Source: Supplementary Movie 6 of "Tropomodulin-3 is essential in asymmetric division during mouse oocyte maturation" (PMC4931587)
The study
The authors reduce or overexpress tropomodulin-3 (Tmod3), a protein that caps the pointed ends of actin filaments, in mouse oocytes maturing in culture, and test what it does in maturation.

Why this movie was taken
It is the knockdown half of a pair; Supplementary Movie 5 is the control. An oocyte from an ICR mouse was injected at the germinal-vesicle (GV) stage with double-stranded RNA against Tmod3 and with RNA for H2B-mCherry, which labels chromatin. The authors use chromatin position to track the spindle; the spindle itself is not labelled. Three panels: left, transmitted light (probably differential interference contrast); middle, a grey fluorescence channel, apparently H2B-mCherry; right, the two merged, with chromatin in red. The printed clock runs from 0.00 to 11.75 h, roughly 15 min per distinct frame (the methods give 5 min intervals for 7–8 h, which does not match). Scale bar probably 20 µm, as in the matching figure.

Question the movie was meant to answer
Where is the chromatin over time in an oocyte with reduced Tmod3, and does its position or the oocyte's form change?

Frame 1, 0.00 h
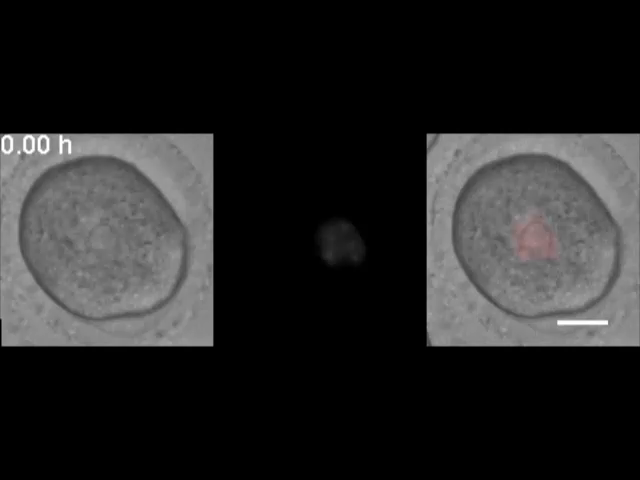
This mouse oocyte is still immature, probably at or very close to the germinal-vesicle (GV) stage. H2B-mCherry fills a dim, roughly 20 µm patch near the cell centre, as expected of histone in an intact nucleus rather than compact condensed chromosomes. The circular outline inside it is probably the nucleolus or part of the nuclear border. No polar body is evident, and the zona pellucida surrounds the cell across a perivitelline space that is wider on one side, where the oocyte looks flattened.

In normal maturation the nuclear envelope breaks down, chromosomes condense, and a spindle assembles near the centre. Mouse oocytes lack centrosomal asters that could reach the cortex, so the spindle relies on actin to move there: a cytoplasmic mesh nucleated by formin-2 and Spire, plus Arp2/3-dependent cortical actin. Arrival at the cortex lets cytokinesis cut off a small polar body and keep most cytoplasm in the egg.

Tmod3 caps the slow-growing pointed ends of filaments, limiting subunit loss there. Depleting it could therefore thin or destabilise the mesh or cortex. The movie tests whether chromatin still migrates and whether the division stays unequal. Actin and the extent of knockdown are not visible here, so chromatin position and cell form are the readouts.

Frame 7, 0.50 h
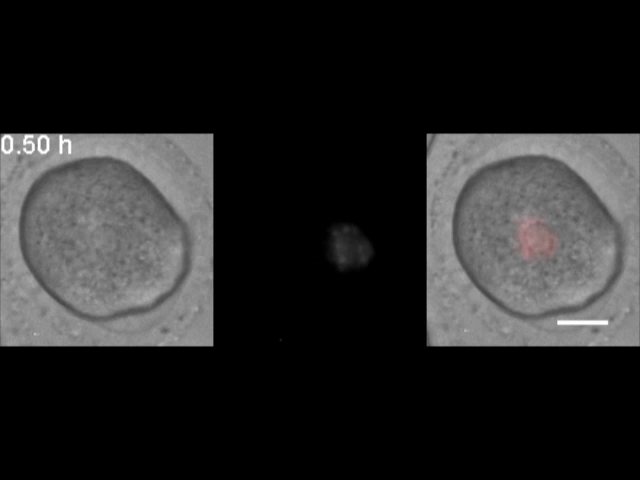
The oocyte is still in GV arrest or only just leaving it: a pale round body about 10 µm across, probably the nucleolus, persists inside the H2B-mCherry territory at 0.25 and 0.50 h. The territory narrows slightly, from about 22 by 18 to 20 by 17 µm, and its haze becomes a little brighter and patchier. This could be the first condensation of chromatin, although a small change of focus would look the same. In normal maturation, CDK1 activation drives condensation, nucleolar disassembly and nuclear envelope breakdown close together, so a nucleolus that is still in place argues against breakdown so far.

The chromatin stays near the cell centre. Its small shift in the fluorescence panel is not matched in the merge, so I would not call it migration. The cell outline is essentially unchanged. The nucleus is therefore behaving as an intact GV, and the actin-dependent step, spindle positioning, has yet to be tested.

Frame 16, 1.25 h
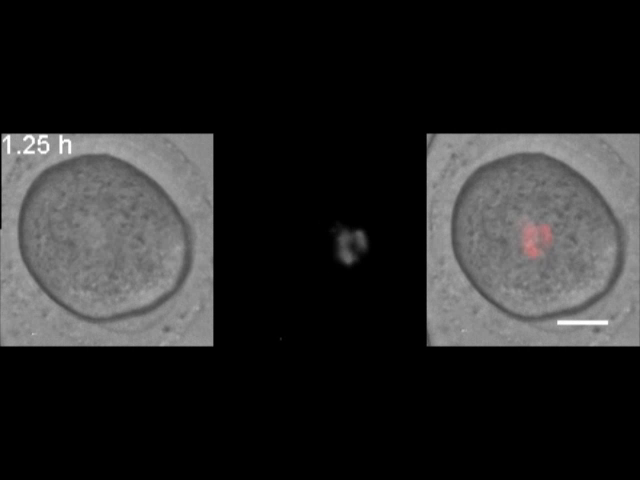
The oocyte now probably undergoes germinal-vesicle breakdown, between 0.75 and 1.00 h. At 0.75 h the chromatin still spans about 20 µm and the round nuclear or nucleolar outline is at its clearest, displaced several micrometres from where it lay before, so the nucleus or its contents have turned or moved. By 1.00 h that outline is gone and the H2B-mCherry has drawn into a brighter ring about 13 µm across its narrow axis.

By 1.25 h the ring is shorter and opens into thick clumps, as expected of condensed bivalents clustering. The dark centre may be space left by the nucleolus, or an early microtubule mass with chromosomes around it, but neither is labelled.

The chromosomes stay near the cell centre. The oocyte also begins to round up: its shallow dent fills out and its flattened side eases, though some flattening remains. This suggests a change in cortical mechanics. The control oocyte in the paired movie also loses flat facets and widens around nuclear breakdown, so rounding as such is unlikely to be an effect of Tmod3 loss. Meiotic resumption evidently proceeds in this injected oocyte.

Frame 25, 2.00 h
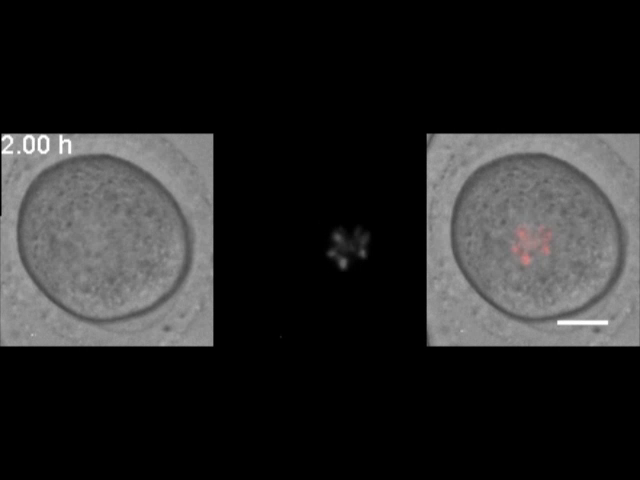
The oocyte is in early prometaphase: its condensed chromosomes begin to separate from one another and spread outward, probably around a growing microtubule mass. The thick H2B-mCherry clumps break into finer ones from 1.50 h, and by 2.00 h about half a dozen compact spots ring a dimmer centre. That is fewer than the 20 bivalents expected, so several must still be clumped, overlapping or out of focus. The group widens from about 13 to 16–17 µm.

In other live studies of mouse oocytes, acentrosomal microtubules first form an apolar ball, and the bivalents move along its surface before the spindle becomes bipolar (PMC12457643). The expansion fits that better than my other suggestion, space left by the nucleolus, which should disperse rather than push chromosomes apart.

The group's centre moves only a few micrometres about the cell centre, so migration has not begun, as expected this early. The oocyte continues to round up slightly. Individualisation has started but is incomplete: about 1.25 h after breakdown, the control oocyte already shows about a dozen separate spots. With one cell each, and only part of the chromosomes in focus, that lag is a hint rather than a Tmod3 effect.

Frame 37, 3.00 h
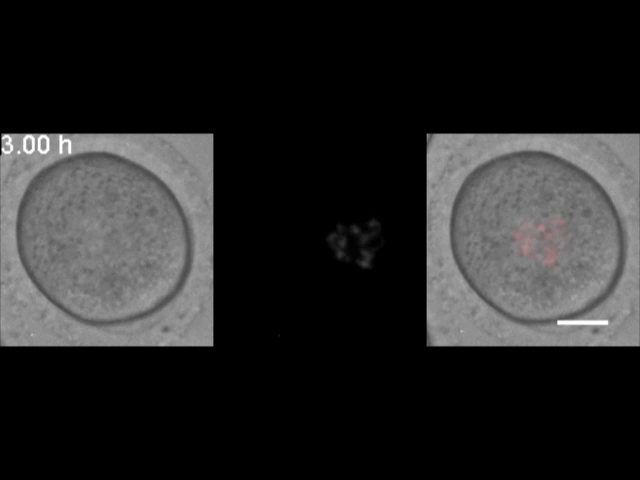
The oocyte remains in prometaphase I, and its bivalents are still spreading apart without forming a plate. The group first tightens slightly at 2.25 h, then opens, fastest between 2.50 and 2.75 h, and reaches about 22 µm by 3.00 h. Expansion therefore comes in bouts, not only the widening I described at 2.00 h, although the small 2.25 h dip could reflect chromosomes leaving the focal plane.

A growing or elongating microtubule mass probably carries the bivalents outward, before attachments are stable enough to align them. By 3.00 h the H2B-mCherry spots are dimmer, more numerous, at about eleven, and irregular, with faint thin arcs on one side. These arcs may be stretched or ring-shaped bivalents, but focus prevents a firm reading.

The group extends mainly to one side, moving its centre about 4 µm but leaving it within 2 µm of the cell centre, so this is uneven spreading rather than migration. The oocyte keeps rounding, its cross-section about 4% larger than at 2.00 h, so the shape change that began near breakdown is still going on. About two hours after nuclear breakdown, the absence of a plate is not evidence of a Tmod3 defect; the control had none at that stage either.

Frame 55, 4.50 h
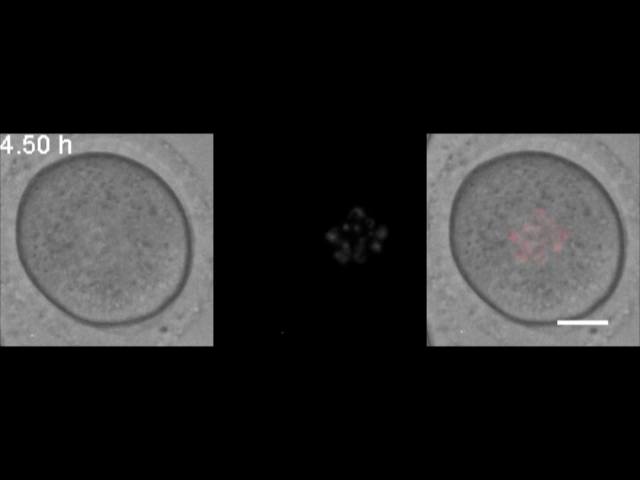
The oocyte stays in prometaphase I, and its bivalents keep rearranging around an open centre without forming an edge-on plate. By 3.50 h the H2B-mCherry clumps form an incomplete ring with a largely empty middle. From 4.00 h several compact spots sit apart at the rim, while one side holds an arched, loop-like signal, probably a stretched ring-shaped bivalent or neighbours that overlap. Such changes suggest that microtubules are still pulling on and reorienting the bivalents.

The ring could be chromosomes on the surface of a microtubule ball. It could equally be the prometaphase belt described in other mouse oocyte studies, where bivalents circle the middle of an elongating spindle, here viewed nearly end-on. A plate seen face-on would also not look like a bar.

Expansion slows, reaching about 25 µm across, with most of the change before 4.00 h. The group's centre moves only about 3 µm, through reshaping. At roughly 3.5 h after nuclear breakdown, a central position is not yet evidence of failed migration.

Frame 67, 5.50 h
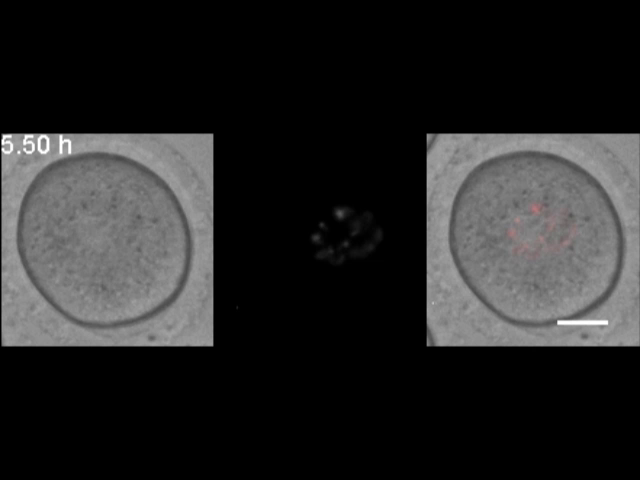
The oocyte is still in prometaphase I: its bivalents clear further from the middle, and their ring becomes oval without closing into an edge-on plate. At 4.75-5.00 h several H2B-mCherry spots still lie inside the group. By 5.25 h most sit around the rim, and by 5.50 h the group is about 28 µm along its long axis but still about 22 µm across. One side then carries a brighter clump, probably overlapping bivalents, while the other holds curved streaks, which may be bivalents under tension.

Lengthening along one axis suggests that the microtubule mass is elongating or tilting, although a change in focal plane could look similar. The cytoplasm inside the ring is smoother than its surroundings, as expected where a spindle excludes organelles, but the spindle is unlabelled.

The group's centre moves about 4 µm in the merge, partly through reshaping, and the nearest chromosomes now lie about 16 µm from the cortex, down from about 20 µm at 4.50 h. The cell outline holds. About 4.5 h after nuclear breakdown, a near-central position is still normal timing: the control's chromosomes were central then too. Alignment is not on the same schedule, because the control had a compact edge-on plate by about 3–3.5 h after breakdown, whereas this oocyte still has an open ring.

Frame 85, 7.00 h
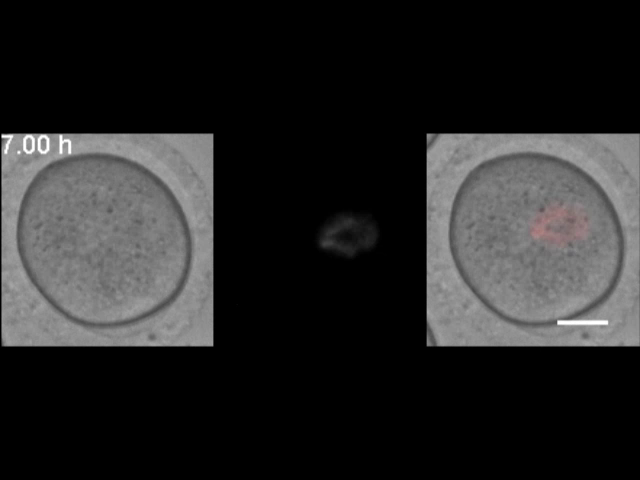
The oocyte is probably moving through late prometaphase: its bivalents gather from an open ring into one compact group. The ring's middle fills by 6.00 h, when several H2B-mCherry signals become parallel rods, as expected of bivalents stretched and co-oriented by opposing kinetochore pulling. By 6.25 h they form a slanted band about 27 by 15 µm. The band then shortens and rounds, and by 7.00 h it is a blurred oval, about 24 by 17 µm, with a dim centre. A forming plate that tilts toward face-on would look like this, although defocus or renewed scattering could too, so metaphase is not proven.

The first clear directed movement also appears. In the merge, the group's centre goes from about 4 to 10 µm off the cell centre between 5.50 and 7.00 h, and its edge closes from about 16 to 10 µm from the nearest cortex. Only the last 4–5 µm, after 6.50 h, appears in both panels, so misregistration leaves the total uncertain. This may be early spindle migration: reduced Tmod3 has not abolished motion, but the chromosomes have not reached the cortex and the cell outline holds.

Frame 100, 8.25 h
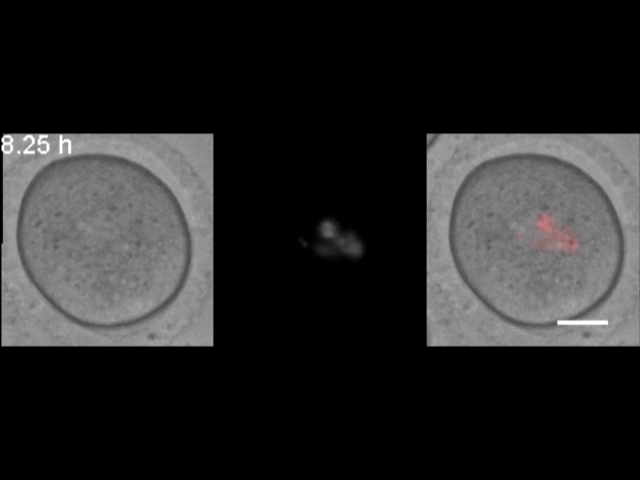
The oocyte's bivalents fail to settle into a plate and instead keep regrouping, now into uneven clusters. The dim-centred oval at 7.00 h breaks up by 7.25 h and tightens into a lobed mass about 20 by 17 µm at 7.50 h. At 7.75 h two projections extend toward the cell centre, and by 8.00 h the group is elongated and slanted. By 8.25 h the H2B-mCherry forms two bright clumps and a dimmer one, with a small spot apart on the central side, probably an unaligned bivalent or fragment of the group out of focus.

This suggests unstable attachments or a turning, poorly organised spindle. Early anaphase is possible, but I see no two parallel chromosome sets moving apart.

The movement toward the cortex is also not sustained. The group stays about 10–12 µm off-centre to 7.75 h, with its edge 10–13 µm from the cortex, then slips back to about 8 µm off-centre, leaving some 16 µm by 8.25 h. In the control oocyte, a plate moved steadily to within about 5 µm of the cortex by roughly 7 h after nuclear breakdown. An advance that stalls and reverses at the same age fits weakened actin-driven transport, or a spindle that is too disorganised to be moved. The outline holds, with no polar body.

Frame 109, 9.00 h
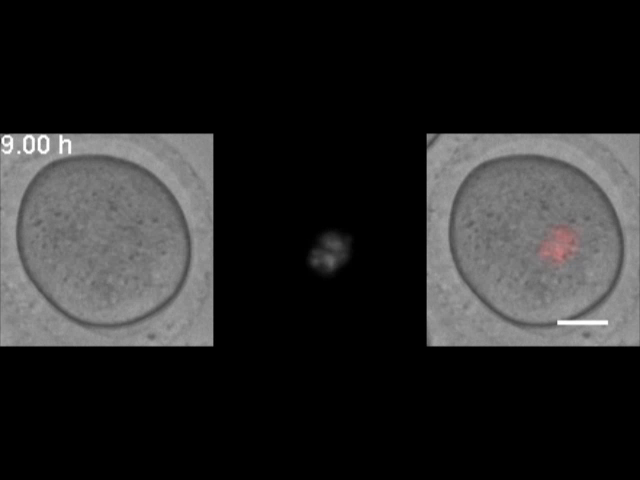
The oocyte keeps rearranging its bivalents without a convincing plate or anaphase. The H2B-mCherry group opens from about 21 to 23 µm across at 8.50 h, stays wide at 8.75 h, then compacts to roughly 20 by 18 µm by 9.00 h. The small separate spot is no longer distinct from 8.50 h; it may have rejoined the group or left focus. The final cluster has two lobes with a dim cleft. They could be early separating chromosome sets, but they remain joined at one edge and are not parallel. Repeated spreading and tightening fits attachments still being made and lost, or a spindle turning in depth.

The group's centre shifts about 5 µm, mostly sideways, leaving some 17 µm to the nearest cortex, so this is not net migration. About 8 h after nuclear breakdown, weakened actin-driven transport remains plausible, but delayed spindle assembly could also keep chromosomes away from the cortex. The smooth outline shows no furrow or polar body.

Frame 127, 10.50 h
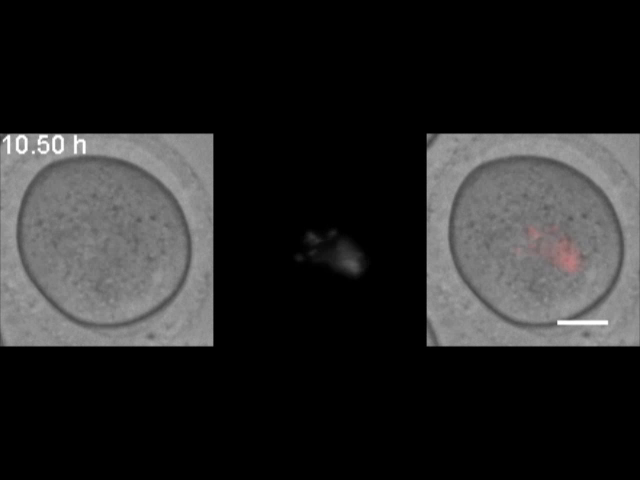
The oocyte's chromosomes now string out along one axis, with a few left apart from the main group. From 9.25 h the compact H2B-mCherry cluster opens, and by 9.50 h several clumps on the central side lie apart from a clump nearer the cortex. The whole array lengthens from about 20 to roughly 30 µm by 9.75 h. By 10.00 h most signal sits in the cortical-side mass, with small spots trailing across a dim gap; the spots persist to 10.50 h, changing arrangement.

Unaligned bivalents near one pole of a disorganised, elongated spindle would explain this best. Abnormal anaphase with lagging chromosomes is also possible, but there are still no two matched sets moving steadily apart and no furrow. The blurred mass lies at another depth, so the unequal signal does not measure chromosome number.

The array does not gain ground on the cortex: its nearest edge fluctuates between about 14 and 18 µm away and ends near 14–15 µm, within 1–2 µm of where it was at 9.00 h. The stretching is mostly toward the cell centre, where the spots trail. About 9.5 h after nuclear breakdown, misalignment as well as stalled migration is evident.

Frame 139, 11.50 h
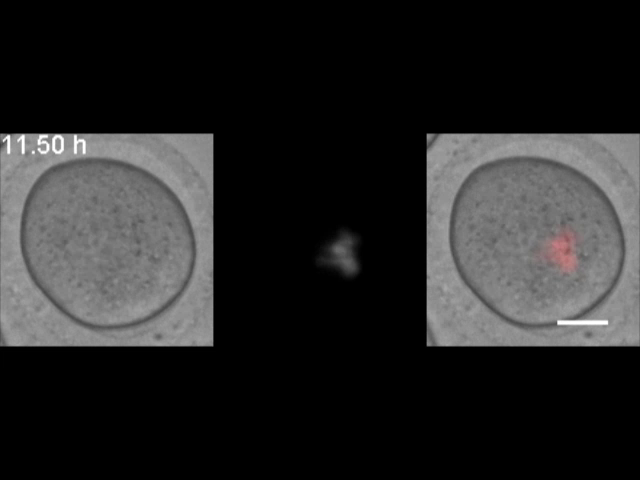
The oocyte draws its scattered chromosomes back into one group, which argues against the abnormal anaphase I raised at 10.50 h: separated homologues would be expected to keep moving apart. At 10.75 h the central-side H2B-mCherry clumps begin to join the main mass. By 11.25 h the last distinct spot has merged, and the array shortens from nearly 30 to about 20 µm. Microtubules are probably pulling unaligned bivalents back from one end of the spindle, although chromosomes turning in depth would also shorten the array.

The regrouping still yields no plate: the cluster is rounded at 11.25 h and three-lobed by 11.50 h. Continued misalignment could keep the spindle checkpoint active and delay anaphase, but neither is measured here.

The chromosomes gather toward the mass nearer the cortex, whose outer edge does not advance, leaving about 15–16 µm. The outline remains smooth, with no furrow or visible polar body about 10.5 h after nuclear breakdown; the control extruded its polar body about 7 h after breakdown. Stalled migration fits weakened actin transport, but spindle disorganisation could also contribute.

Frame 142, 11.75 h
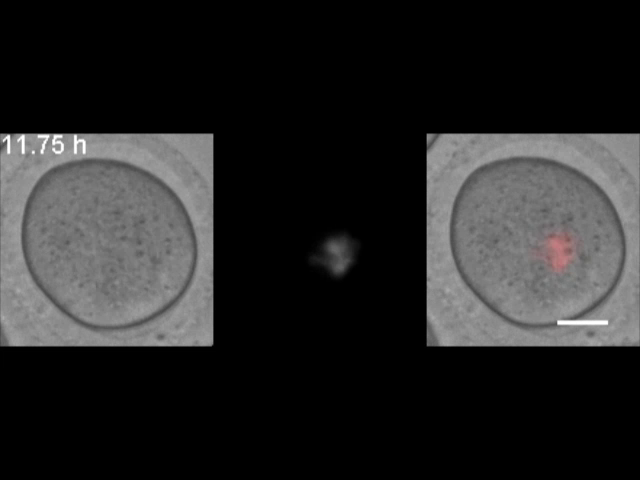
The oocyte ends the recording apparently still in meiosis I, with its chromosomes off-centre but short of the cortex and not in a recognisable plate. The H2B-mCherry group closes from three lobes into a rounder cluster with two brighter clumps, while a faint projection still points toward the cell centre. This is probably more bivalent jostling or spindle tilt; the two clumps stay joined, so they are not evidence of anaphase.

The group's centre shifts only about 1.5 µm back toward the cell centre, no more than earlier fluctuations, but its outer edge draws in as it rounds up, leaving roughly 18 µm to the nearest cortex.

The outline shows no furrow or visible polar body nearly 11 h after nuclear breakdown. Meiosis therefore resumed, but migration and division were not completed. The control oocyte had divided unequally by about 7 h after breakdown, so this cell is clearly abnormal by comparison. Weakened actin transport after Tmod3 depletion could explain this, but poor alignment may also hold the checkpoint active. More cells, a spindle marker and a rescue are needed to separate these possibilities from injection or imaging damage.

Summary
A mouse oocyte divides unequally by building a spindle near its centre and moving it to the cortex through actin, so that most cytoplasm stays in the egg. Tmod3 normally protects filament pointed ends, so its loss could weaken that transport.

Here H2B-mCherry first fills a roughly 20 µm territory around a nucleolus-like body, as in an intact nucleus. Germinal-vesicle breakdown probably occurs between 0.75 and 1.00 h, when that outline disappears and chromatin condenses. By 2.00 h the bivalents begin to separate, then spread into an open ring about 28 µm long at 5.50 h, probably on a growing microtubule mass.

They gather by 6.25–7.00 h and move off-centre, but never hold a clear plate. Clusters repeatedly open and close, several chromosomes stray from about 9.50 to 10.50 h, and they rejoin by 11.25 h. At 11.75 h the oocyte apparently remains in meiosis I, with no furrow or visible polar body.

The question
In the merge, the chromatin starts near the cell centre and stays within about 4 µm of it to 5.50 h. It then moves to about 10 µm off-centre by 7.00 h, with its edge about 10 µm from the cortex, and stalls: it fluctuates between 7 and 12 µm off-centre and ends near 10 µm, with its edge some 18 µm from the cortex. The fluorescence panel drifts differently; a particle seen in both channels supports the merge up to 5.75 h, but the later distance cannot be checked this way. Migration therefore starts but is not completed.

The control (Movie 5) forms a compact plate by about 3–3.5 h after breakdown, carries it from the centre to within about 5 µm of the cortex between 5.75 and 7.50 h on its clock, and cuts off a polar body by 7.75 h, about 7 h after breakdown. The depleted oocyte begins to move at a similar age but without a plate, and does not divide in nearly 11 h.

The depleted oocyte rounds up and its cross-section grows about 12% by 3.75 h, then its form changes little. The contrast fits weakened actin transport, but it rests on one cell each, and actin, spindle and knockdown are unseen here, so Tmod3 loss is the likely rather than proven cause.

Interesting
First, the bivalents rearrange for some 10 h without a stable plate, so alignment as well as position differs from the control. In other work, spindle actin promotes kinetochore fibres in mouse oocytes (reviewed in PMC6789129), and oocytes with abnormally low cortical tension show both poor migration and misaligned chromosomes (PMC7125192), so disturbed actin could cause both. I am fairly sure of the misalignment, less of its cause, since a tilted plate can look disordered; the control's plate also became broad and round in view just before division. Three-dimensional imaging of tubulin and kinetochores, with RNA-resistant Tmod3 rescue, would test this.

Second, the stray chromosomes rejoin by 11.25 h, so capture and pulling probably still work while anaphase is delayed. An active checkpoint is a guess; extra-soft oocytes enter anaphase on time despite misaligned chromosomes (PMC7125192), so misalignment alone need not explain the delay. Imaging Mad2 and securin, or adding an Mps1 inhibitor, would show whether the checkpoint holds the cell.

Third, the paper's actin movies suggest where transport may fail. In the control (Movie 3), actin bands flank a spindle-shaped zone and reach the cortex before a polar body forms; in another depleted oocyte (Movie 4), actin forms a diffuse central haze with no such clear bands for most of the movie, and no polar body appears. Brightness cannot be compared between them, and the spindle may lie at another angle. Imaging actin and chromosomes together in the same oocytes would show whether a weak actin cage precedes stalled movement. Rounding is less telling: the control also rounds and enlarges near breakdown, though over about an hour rather than three.

